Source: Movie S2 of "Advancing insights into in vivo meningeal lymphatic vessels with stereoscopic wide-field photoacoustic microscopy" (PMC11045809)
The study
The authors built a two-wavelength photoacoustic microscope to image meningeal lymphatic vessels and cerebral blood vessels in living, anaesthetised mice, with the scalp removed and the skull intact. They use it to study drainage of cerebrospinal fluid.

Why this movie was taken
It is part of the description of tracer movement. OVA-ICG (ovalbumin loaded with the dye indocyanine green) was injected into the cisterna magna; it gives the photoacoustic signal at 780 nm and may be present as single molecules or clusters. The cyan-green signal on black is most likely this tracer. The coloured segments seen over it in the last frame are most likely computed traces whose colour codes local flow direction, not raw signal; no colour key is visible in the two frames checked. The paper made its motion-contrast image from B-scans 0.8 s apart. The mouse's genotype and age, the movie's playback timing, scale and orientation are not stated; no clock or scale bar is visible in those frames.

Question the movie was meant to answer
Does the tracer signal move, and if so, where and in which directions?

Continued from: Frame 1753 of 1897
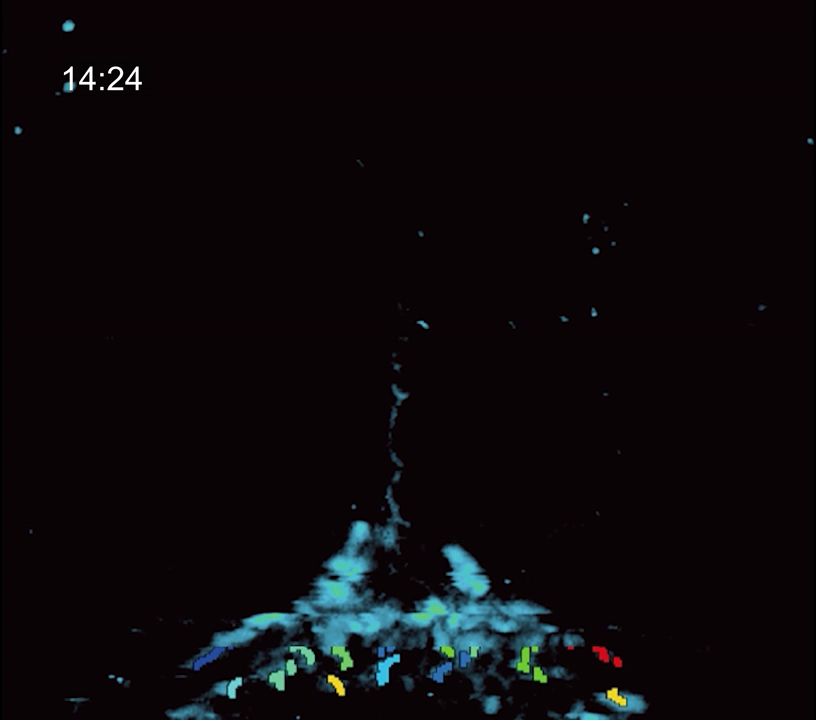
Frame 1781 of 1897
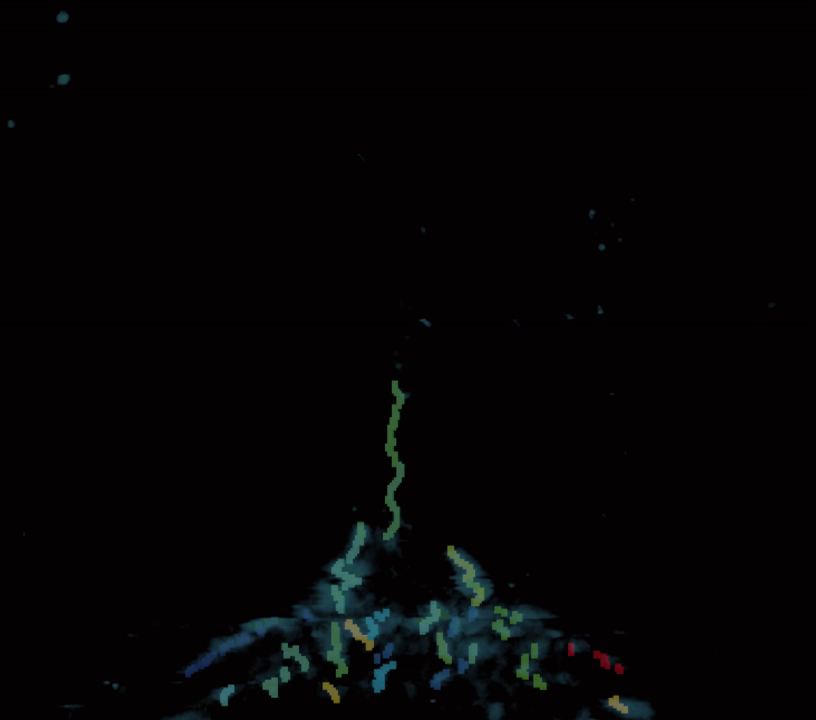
Tracer flow, taken as a whole, now appears to run backward along the sagittal sinus and fan outward at the confluence. The last rear sequence reaches about 15:23 without new traces. After a blackout, the authors bring all the stretches together on one map, which is still fading in, so its dimness is not tracer loss.

The coding changes broadly in order from one outer flank, through the midline strand, to the other. As arrows already marked those three directions, this supports the reading of the code as flow angle, although a code for vessel orientation alone could look similar. The match is loose: a few outer pieces run almost straight backward yet carry their flank's code. Seen together, the inward-slanting trace near the confluence, first marked in the previous transverse sinus sequence, and the one farther back share the same coding, so cross-flow may occur in more than one place, in looped lymphatics, CSF eddies or mistracking.

The midline trace still stops short of both arms, though its rear end bends toward the nearer one, so transfer between them remains unproven. The map also joins separately clocked sequences, so it shows a flow pattern rather than one moment.

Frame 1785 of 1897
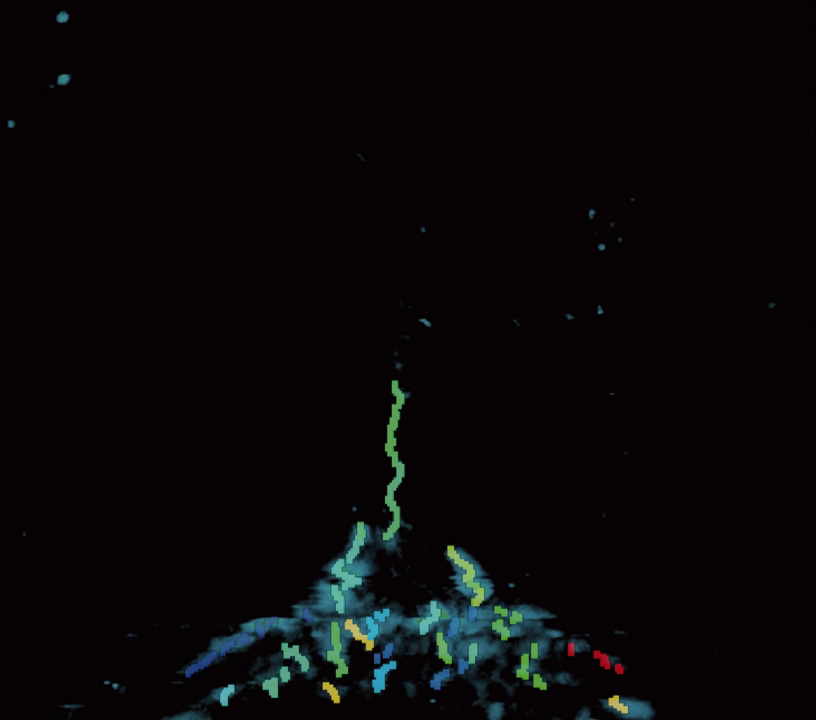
The tracer's flow pattern did not visibly change over this interval: the combined map goes on brightening in traces and OVA-ICG signal alike, without any new patch or path, so this is a fade-in and not new filling. The traces have reached about four-fifths, and the tracer about two-thirds, of the brightness range over which they can be judged, so the fade is not yet over.

In this brighter view, the inward slant I described left of the midline has a counterpart on the other side, where short traces slant backward toward the midline with coding close to that of the opposite outer flank. If the code is flow angle, tracer crosses inward from both sides within a mainly backward, outward field. A looped lymphatic bed near the transverse sinuses could produce this, and so could CSF mixing or mistracking. The coding shifts slightly where the midline strand bends, and in one arm where the path turns from straight backward to outward, which probably reflects gentle bends in their courses. No segment clearly marks forward return flow, but without a key a code for orientation alone could hide it.

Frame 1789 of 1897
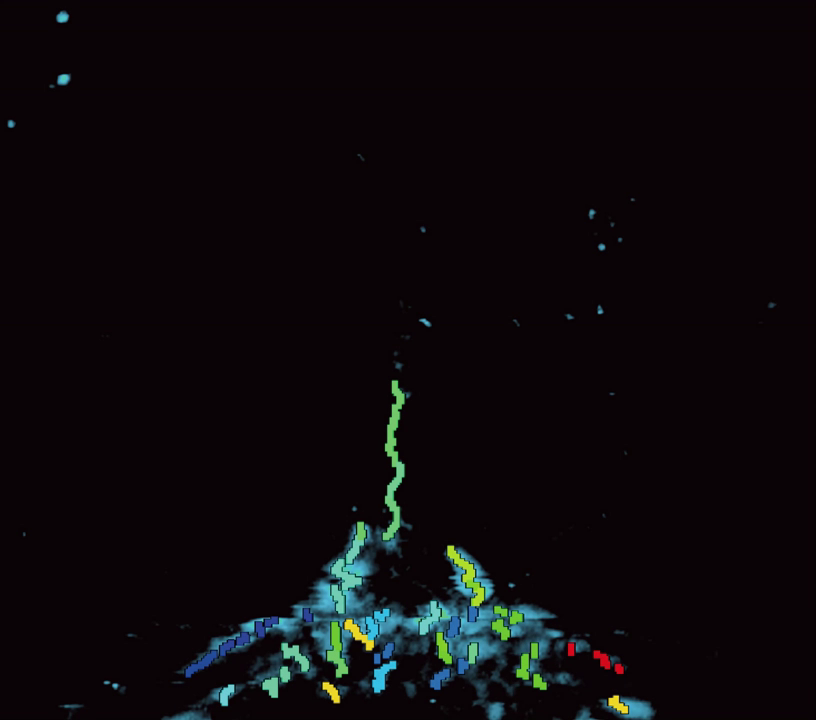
The tracer's flow pattern did not visibly change: every trace keeps its place and shape while traces and OVA-ICG signal brighten together, nearly completing the fade-in.

The clearer coding limits how finely direction can be read. In the more crooked arm, the trace doubles back toward the midline, yet its coding hardly changes through that bend. The code probably averages flow over a segment, so the zigzag could be a winding lymphatic or tracking jitter. Just behind that arm, an inward-slanting trace and an outward-slanting one converge at their rear ends. If both run backward, two branches may join there, as in a looped lymphatic bed, but CSF streams mixing or mistracking would look similar.

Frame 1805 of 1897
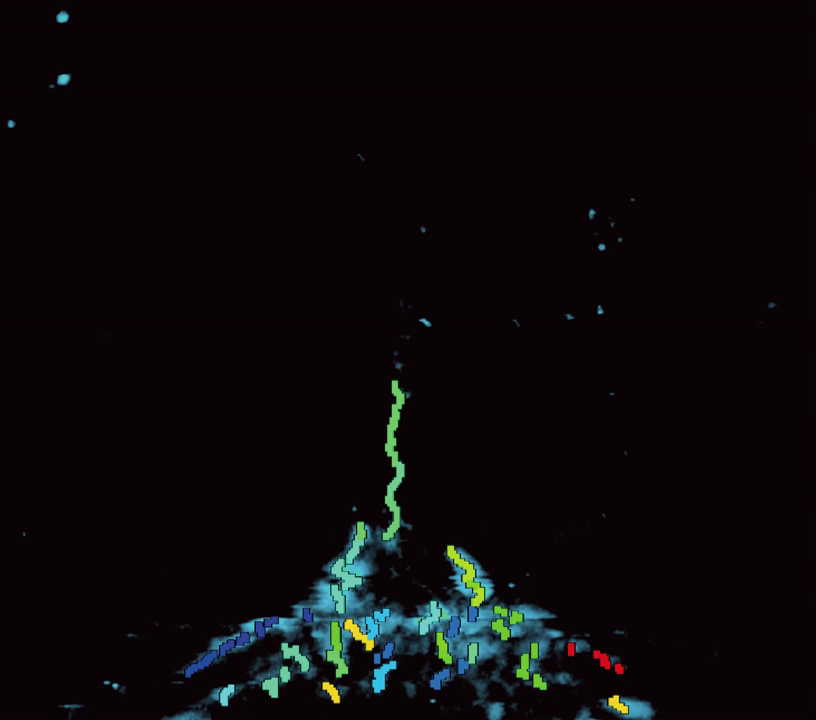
The tracer's flow pattern did not visibly change: every trace and patch of OVA-ICG keeps its place, and the brightness has levelled off, so the fade-in is over. The steady picture is a finished summary and does not show that drainage has stopped.

The two flanks are not equally well supported. On one, the outer trace follows a nearly continuous band of tracer, as a filled vessel beside the transverse sinus would look. On the other, the outermost forward pieces are short, separated and lie over faint tracer. That route may be less filled or deeper, or its tracking less reliable, so outward drainage there is probable but rests on thinner evidence. The isolated spots far forward carry no traces at all, so the map says nothing about where tracer enters the midline path.

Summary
Cerebrospinal fluid carries proteins out of the skull partly through lymphatic vessels, including those of the dura beside the venous sinuses. Here OVA-ICG, injected into the cisterna magna, already fills a thin midline strand, two oblique arms and broad posterior bands at frame 1. This distribution stays fixed, so all reported movement comes from the authors' traces and arrows.

Tracer is marked as running backward beside the sagittal sinus in three stretches (completed by frame 833), the last bending toward one arm, then backward and outward along both arms (completed by frame 1133). Farther back, arrows mark outward drainage on both flanks (by frames 1473 and 1753), around a mixed centre. Frames 1781–1805 combine these stretches into one fan-shaped pattern, which then stays still.

Each sequence probably lasts about 16 s and has its own clock, so the map is not one moment or one followed bolus. Traces on both sides are uncovered level with each other by a front-to-back display sweep, so their growth gives neither speed, timing nor direction. Paired, pressure-driven lymphatic routes fit, but venous blood, CSF-space flow and tracking errors remain possible.

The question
Partly. The OVA-ICG map itself shows no visible movement: frames 1, 993 and 1473 keep the same pattern. The authors' arrows indicate that tracer does move: backward along the midline (frames 217–833), backward and outward along the two arms (by frame 1133), and outward on both flanks behind them (by frames 1473 and 1753). Frame 1805 summarises this. Opposite directions on the two sides argue against simple head drift. Direction between the flanks is unresolved, because those traces have no arrows and no code key. The movie does not show transfer from midline to arms, exit from the skull, or which vessel type carries the tracer.

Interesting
1. Midline tracer is marked as moving backward, toward the region already richest in tracer. Diffusion alone would not favour this, so bulk flow with entry farther forward is possible. Backward is also the direction of sinus blood, whereas human MRI found lymphatic flow beside this sinus running forward (PMC10224581). Confidence is therefore low to moderate. Imaging from injection onward, with raw B-scans, a scale and a blood-flow channel, would test it.

2. Some traces near and behind the confluence slant inward within an outward field (frames 1417, 1753 and 1805). Looped lymphatics could carry cross-flow, but CSF eddies or mistracking may explain it. Confidence is low. Repeated tracking of raw B-scans, then LYVE1 or PROX1 staining of the same dura, would show whether vessels follow these paths. Staining matters because it is disputed whether CSF tracers enter dorsal dural lymphatics at all (PMC8004496).

3. One flank has a nearly continuous tracer band, while the other has short, separated forward traces over faint signal (frame 1805). Drainage may be unequal, or one vessel deeper. The asymmetry is visible, but its cause is uncertain. Comparing more mice, head angles and tracer in left and right cervical nodes would test this.

